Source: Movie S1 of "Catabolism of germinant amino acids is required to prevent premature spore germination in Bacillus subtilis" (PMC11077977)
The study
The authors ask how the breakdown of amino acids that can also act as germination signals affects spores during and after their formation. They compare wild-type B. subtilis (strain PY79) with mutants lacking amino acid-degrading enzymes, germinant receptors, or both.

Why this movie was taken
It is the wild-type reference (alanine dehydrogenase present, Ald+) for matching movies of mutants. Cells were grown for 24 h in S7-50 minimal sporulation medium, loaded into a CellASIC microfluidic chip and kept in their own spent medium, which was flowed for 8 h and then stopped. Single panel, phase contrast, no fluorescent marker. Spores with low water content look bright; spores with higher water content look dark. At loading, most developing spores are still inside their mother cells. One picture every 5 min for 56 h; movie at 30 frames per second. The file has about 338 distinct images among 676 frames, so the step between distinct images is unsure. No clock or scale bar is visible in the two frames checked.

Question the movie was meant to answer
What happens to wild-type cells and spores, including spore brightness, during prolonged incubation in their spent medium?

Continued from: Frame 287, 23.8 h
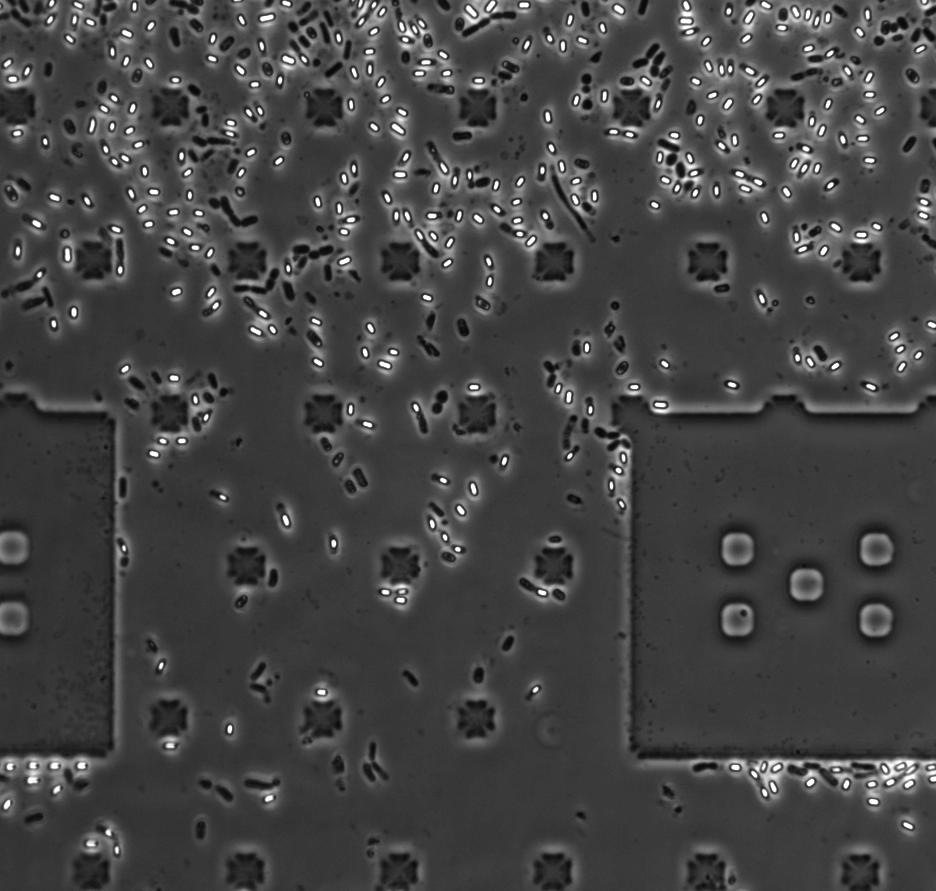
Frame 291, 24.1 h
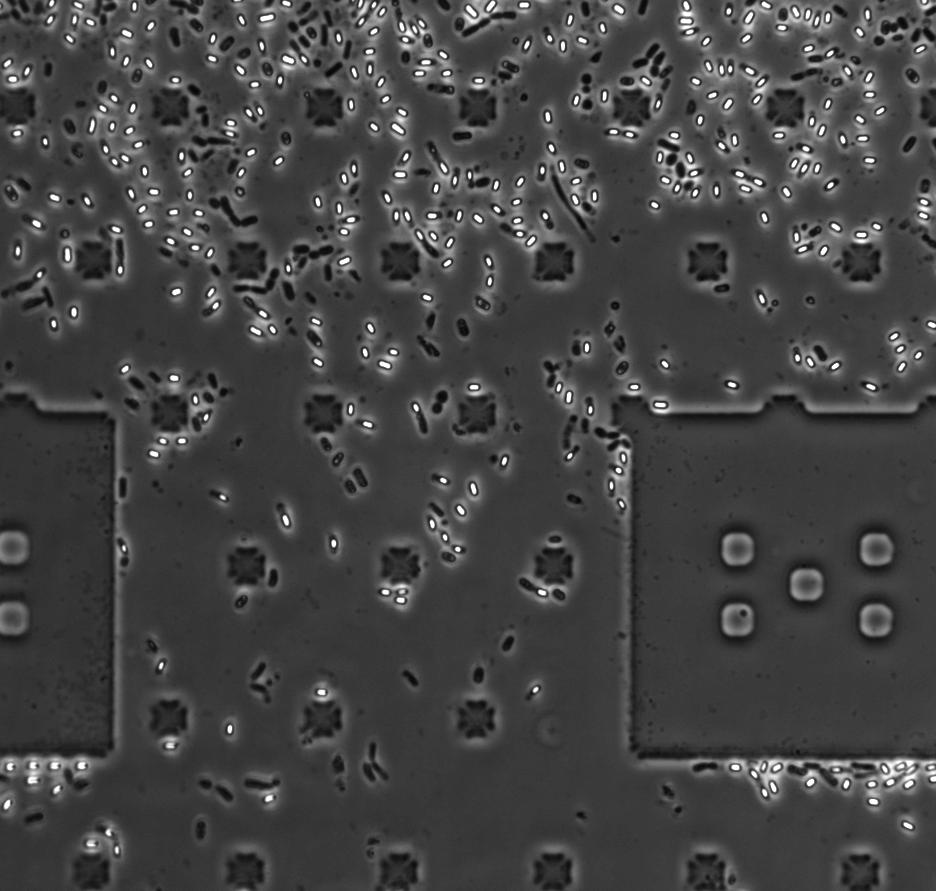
The system does not visibly change over these roughly 20 minutes: the spores stay dormant and the surviving vegetative cells stay intact. The spores I can follow, both free and still inside mother cells, including those packed along the chamber wall, keep their brightness, so their cores remain dehydrated. In other work, the wait before a spore releases its dipicolinic acid varies from minutes to hours or longer, but the release itself takes only about 2 minutes (PMC11841064). An interval this short could therefore catch a spore in the act of darkening, and seeing none suggests that such events are at least rare now.

The dark rods, the chain near the left-hand post and the long filament keep their contrast and outline, with no clear new lysis, growth or division. This fits the scattered lysis of the preceding hours, in which single cells fail far apart in time, rather than a synchronous collapse. The stillness adds no new evidence on whether Ald activity, scarce germinant or low spore responsiveness maintains dormancy.

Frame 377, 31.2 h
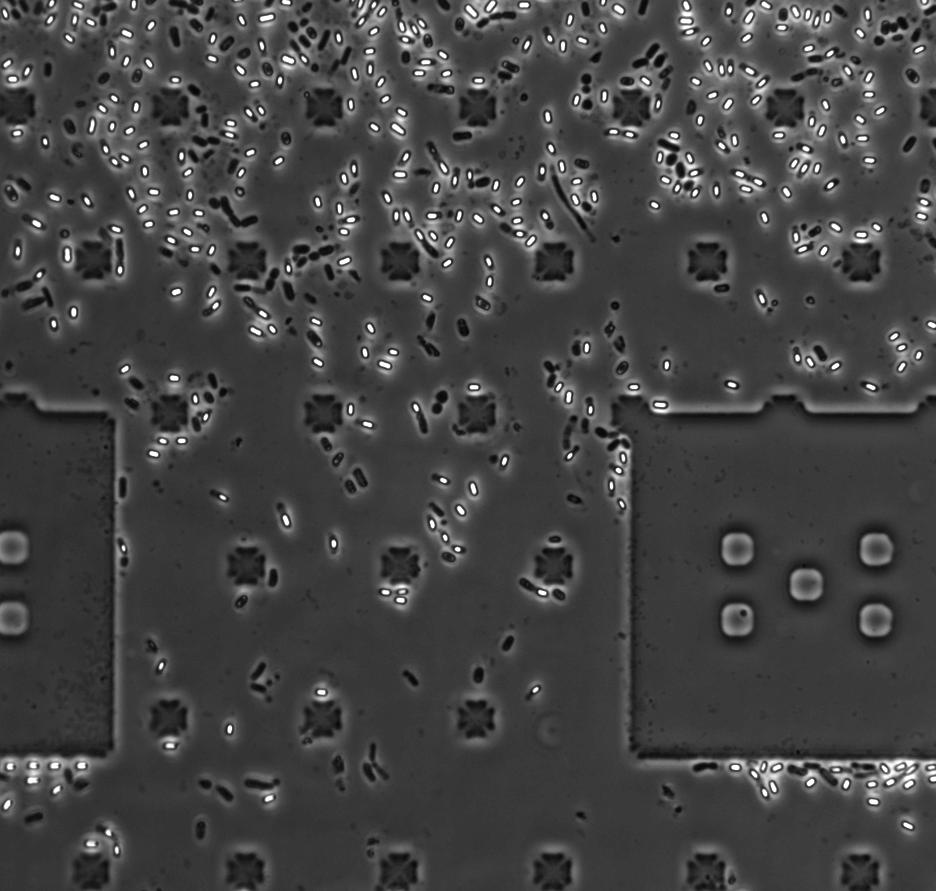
The spores remain dormant through these seven hours, and loss of vegetative cells has slowed to a few sites. Nearly all the bright spores I can follow, free or enclosed, hold their brightness in place, so their cores stay dehydrated. The already dark spores neither regain brightness nor grow out.

In the crowded group below the upper-left posts, a dark chain stays continuous until about 28 h, then is shorter and broken by 31.2 h, probably because one or more cells lysed. Single cells also fade at about 28 to 30 h in the dense upper part of the chamber, including a round cell in a cluster and the end of a chain. The bent chains beside the post below and the long filament keep much of their outline and contrast, so the faster lysis of about 15–20 h did not become a general collapse. The most autolysis-prone cells may already be gone, leaving cells with stable envelopes, though intact outlines do not prove they are alive.

Fewer than one bright spore in ten still has a dark body at a pole: most releases are complete and the remaining mother cells rarely lyse. Continued dormancy is consistent with Ald limiting L-alanine, but slower lysis would also release less germinant.

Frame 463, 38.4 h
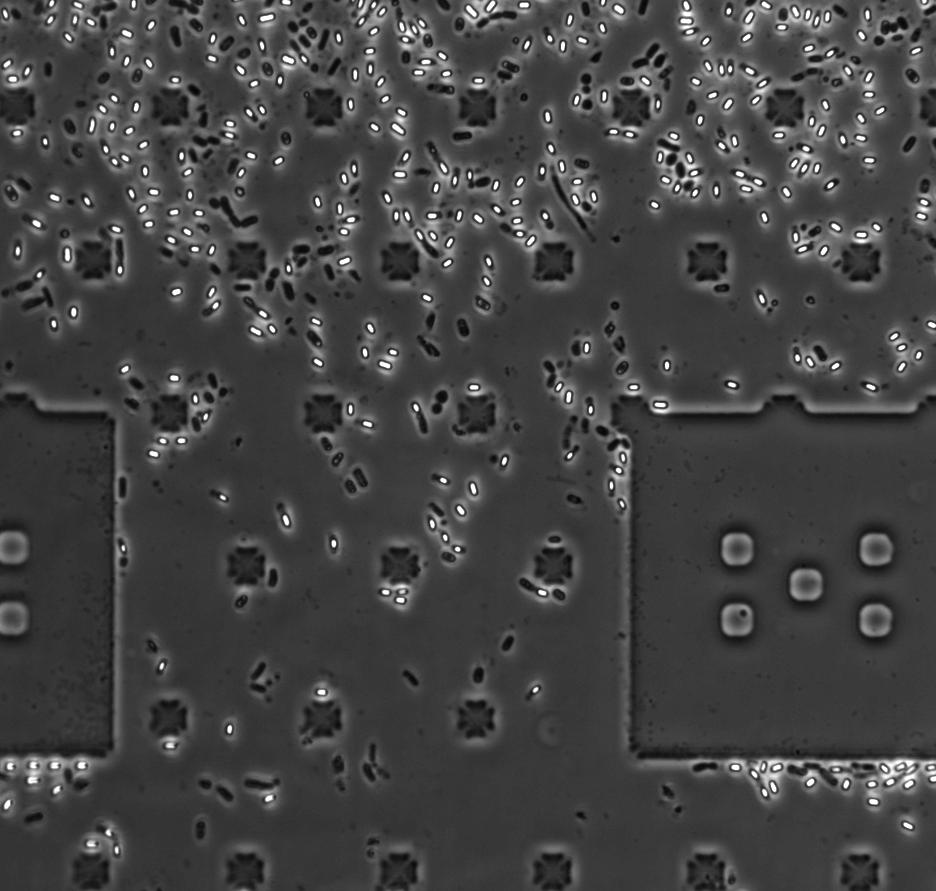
The spores stay dormant and most remaining vegetative cells stay intact, with very little visible change over these seven hours. Bright spores, both free and enclosed, keep their brightness in place, so their cores remain dehydrated. A germination rate of even 1% per hour would have darkened about 7% of the spores by now, so commitment must be rarer than that.

Cell loss continues at isolated sites. At the upper corner of the right-hand chamber wall, a dark cell beside a surviving neighbour fades by about 36 h, and near an upper post a rod that was already pale disappears by about 35 h while the rod beside it swings into the gap. Both fit slow leakage and final collapse of the envelope. The long filament, the bent chains and most scattered rods keep their outlines and contrast, with no clear growth or division. These cells still retain dense contents, but phase contrast cannot tell starved, living cells from dead, unlysed ones.

The few mother cells still around bright forespores also persist, so release has nearly stopped. With little lysis, little new germinant is probably entering the still medium, so this quiet period tests Ald's protection only weakly.

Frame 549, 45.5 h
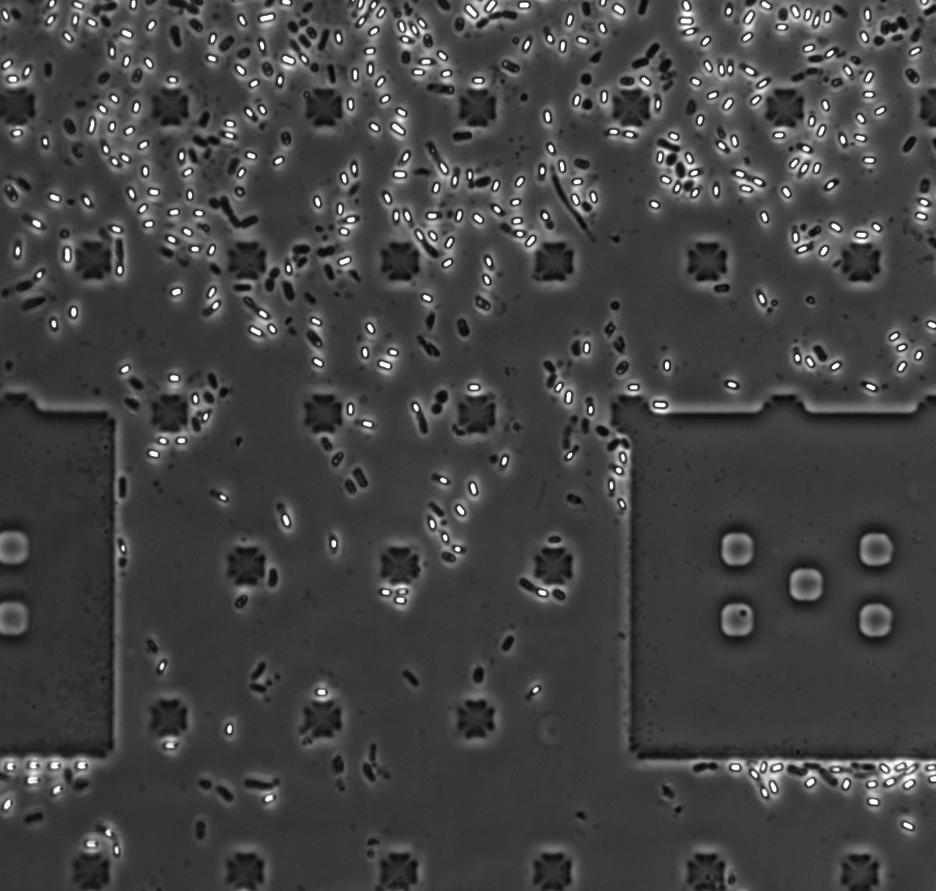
The spores stay dormant through another seven hours, while single vegetative cells continue to lyse at several scattered sites. In the bent group near the left edge, one dark rod thins and fades between about 43 and 45 h, while the rods beside it keep their place and contrast. A cell beside the upper-left post disappears by about 42 h, another near the upper central post by about 43 h, and the middle of three rounded cells in a row by about 45 h, leaving its two neighbours dark. With no flow and neighbours largely in place, lysis is likelier than drift. Their walls probably failed late, through slow autolysin action or accumulated damage, so the surviving outlines do not mark permanently stable envelopes. The rounded shape of some survivors suggests that their walls, too, have weakened.

The spores I can follow, free or enclosed, keep their brightness, including those packed along the chamber walls, so I see no new core rehydration. The already dark spores still do not grow out, and the long filament and remaining chains are nearly unchanged. The few mother cells that still hold bright forespores persist. These lyses add some germinant to still medium, so continued dormancy is consistent with L-alanine breakdown by Ald but, without the mutant, does not demonstrate it.

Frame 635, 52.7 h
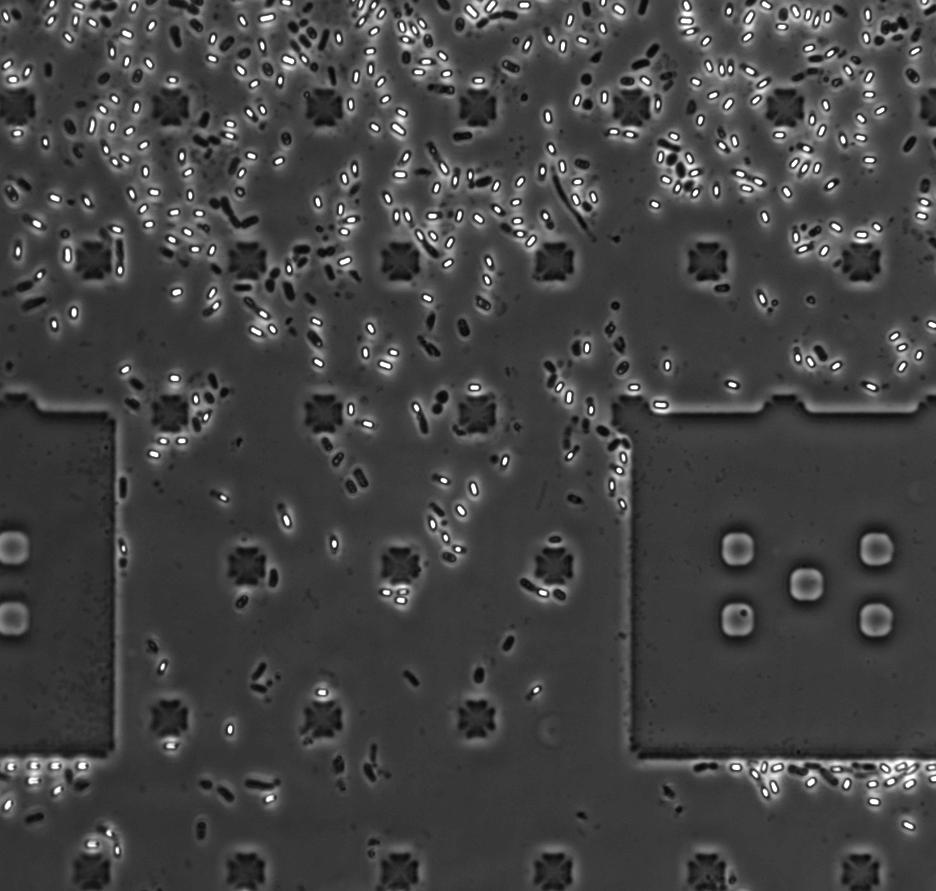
The spores stay dormant and nearly all remaining cells stay intact; over these seven hours I see one convincing lysis and no germination, growth or division. In the crowded group beside an upper post, a dark cell fades to a faint ghost by about 48 h while the rods touching it stay dark. Free spores and forespores still inside mother cells keep their brightness and positions, so their cores remain dehydrated. This state probably needs little upkeep: in other work, dormant spores show almost no metabolism, and the cortex, the low-permeability inner membrane and stored dipicolinic acid hold water out.

The likely darkenings all came by about 7 h, while medium still flowed. They therefore look more like an early, small group of poorly protected or unusually responsive spores than the start of a continuing process. These dark bodies still produce no rods.

The long filament, the kinked chains and the last mother cells also persist, so autolysis and spore release have almost stopped. Ald made in the mother cell or forespore could have helped keep L-alanine low earlier, but so static a system cannot show whether it is still needed now.

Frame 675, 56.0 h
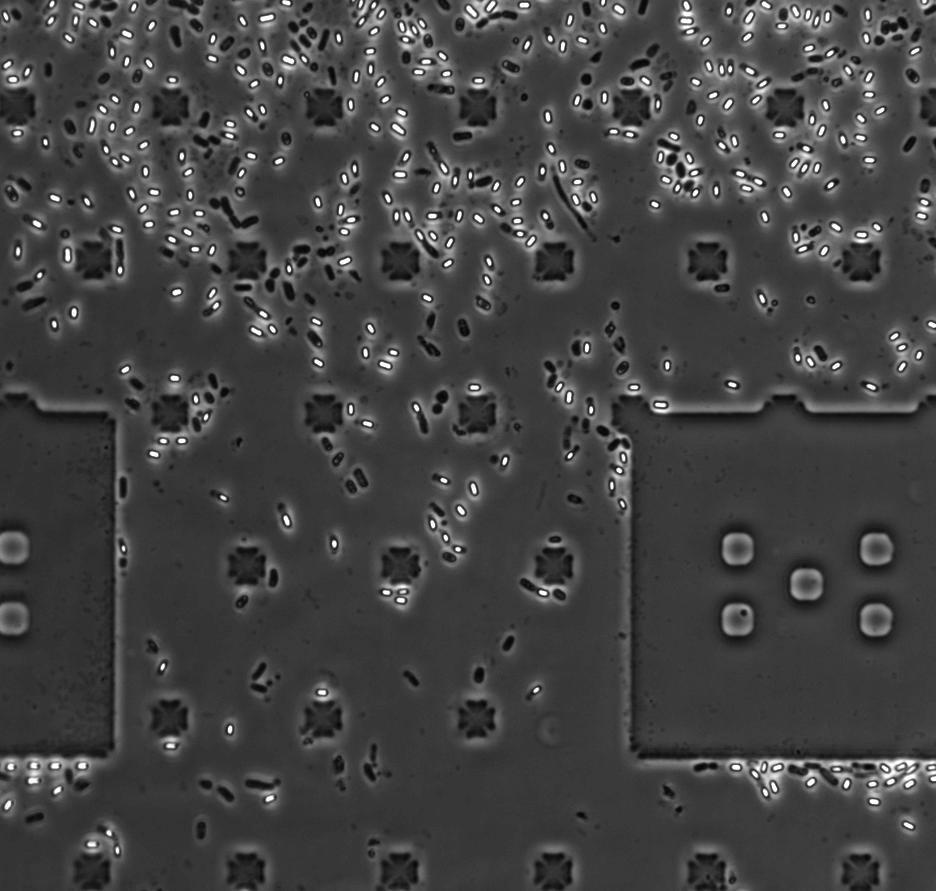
The system ends at a standstill: over these last three hours I see no germination, outgrowth, lysis or division. Free spores and the forespores still inside mother cells, including those at the chamber corner, keep their brightness, so their cores remain dehydrated at 56 h. The dark oval bodies, some with a greyish centre, also stay as they are; some may be forespores that never fully dehydrated rather than germinated spores.

For the wild type, then, prolonged incubation in spent medium leaves most spores dormant, with only a few early darkenings, while lysis removes some vegetative cells. Ald probably contributes by keeping L-alanine below the level that activates GerA, during spore formation or afterward. Scarce germinant from other causes would look the same, so that role rests on comparison with spores lacking Ald, and with spores lacking both Ald and the germinant receptors.

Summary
Starved *B. subtilis* mother cells build forespores whose dehydrated cores look phase-bright, then lyse and free them. At 0 h about a third of the bright spores that could be scored still have a dark cell body at a pole; this falls to about a fifth by 6 h, a seventh by 11 h and under a tenth by 31 h, so most release is early. In the first 1.3 h a few small forespores go dark inside intact mother cells, and between about 3 and 7 h eight free spores darken in place, roughly 2% of those in view; none grows out. Meanwhile late forespores in two cells turn bright. Some non-sporulating chains grow until about 8 h, close to the stated end of flow, then stop. Several of these break down by 17.4 h, and scattered single cells lyse until about 48 h. After 7 h I find no further darkening, and most spores remain bright at 56 h. Low L-alanine, maintained by Ald, could explain this dormancy, but the movie measures neither. Times depend on the frame-derived labels.

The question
The movie answers the descriptive question clearly: during 56 h in spent medium, most wild-type spores stay phase-bright and therefore dehydrated, while most mother cells around them lyse. The exceptions are early, such as the lowest spore in the column left of the central filament, bright at 0.0 h and dark by 6.0 h. Why spores stay bright is not answered by this movie alone, where Ald activity, scarce germinant and low spore responsiveness look alike. In the matching movies, the count of bright bodies falls by about 40% from its early peak without Ald, but hardly falls without Ald and GerA together. This supports protection by Ald against GerA-dependent germination, although such counts do not follow individual spores. Brightness also does not test viability.

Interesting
First, losses of brightness come in two early groups: forespores inside mother cells before about 1.3 h, with one more near 5 h, and free spores at about 3–7 h. They could mark incompletely matured or unusually responsive spores, or damage. I am fairly sure of the timing but unsure of the cause. Tracking individual spores from forespore formation, in wild type and in a germinant-receptor mutant, with a dipicolinic acid assay, would separate these.

Second, some dark chains grow until about 8 h, the dark area around the left-hand post rising by about 60%, hold that size, and then lyse from about 12–16 h onward. Growth and lysis are clear; the link to the end of flow is a coincidence in time that needs testing. Varying the stop time, with a membrane dye and a growth reporter, would test it, and autolysin or prophage mutants would test how they lyse.

Third, a small minority of mother cells keep bright forespores enclosed for all 56 h. They may have died before activating their autolysins, or lack the enzymes. Persistence is clear, its cause a guess. A late mother-cell (SigK) reporter plus a viability dye would help.

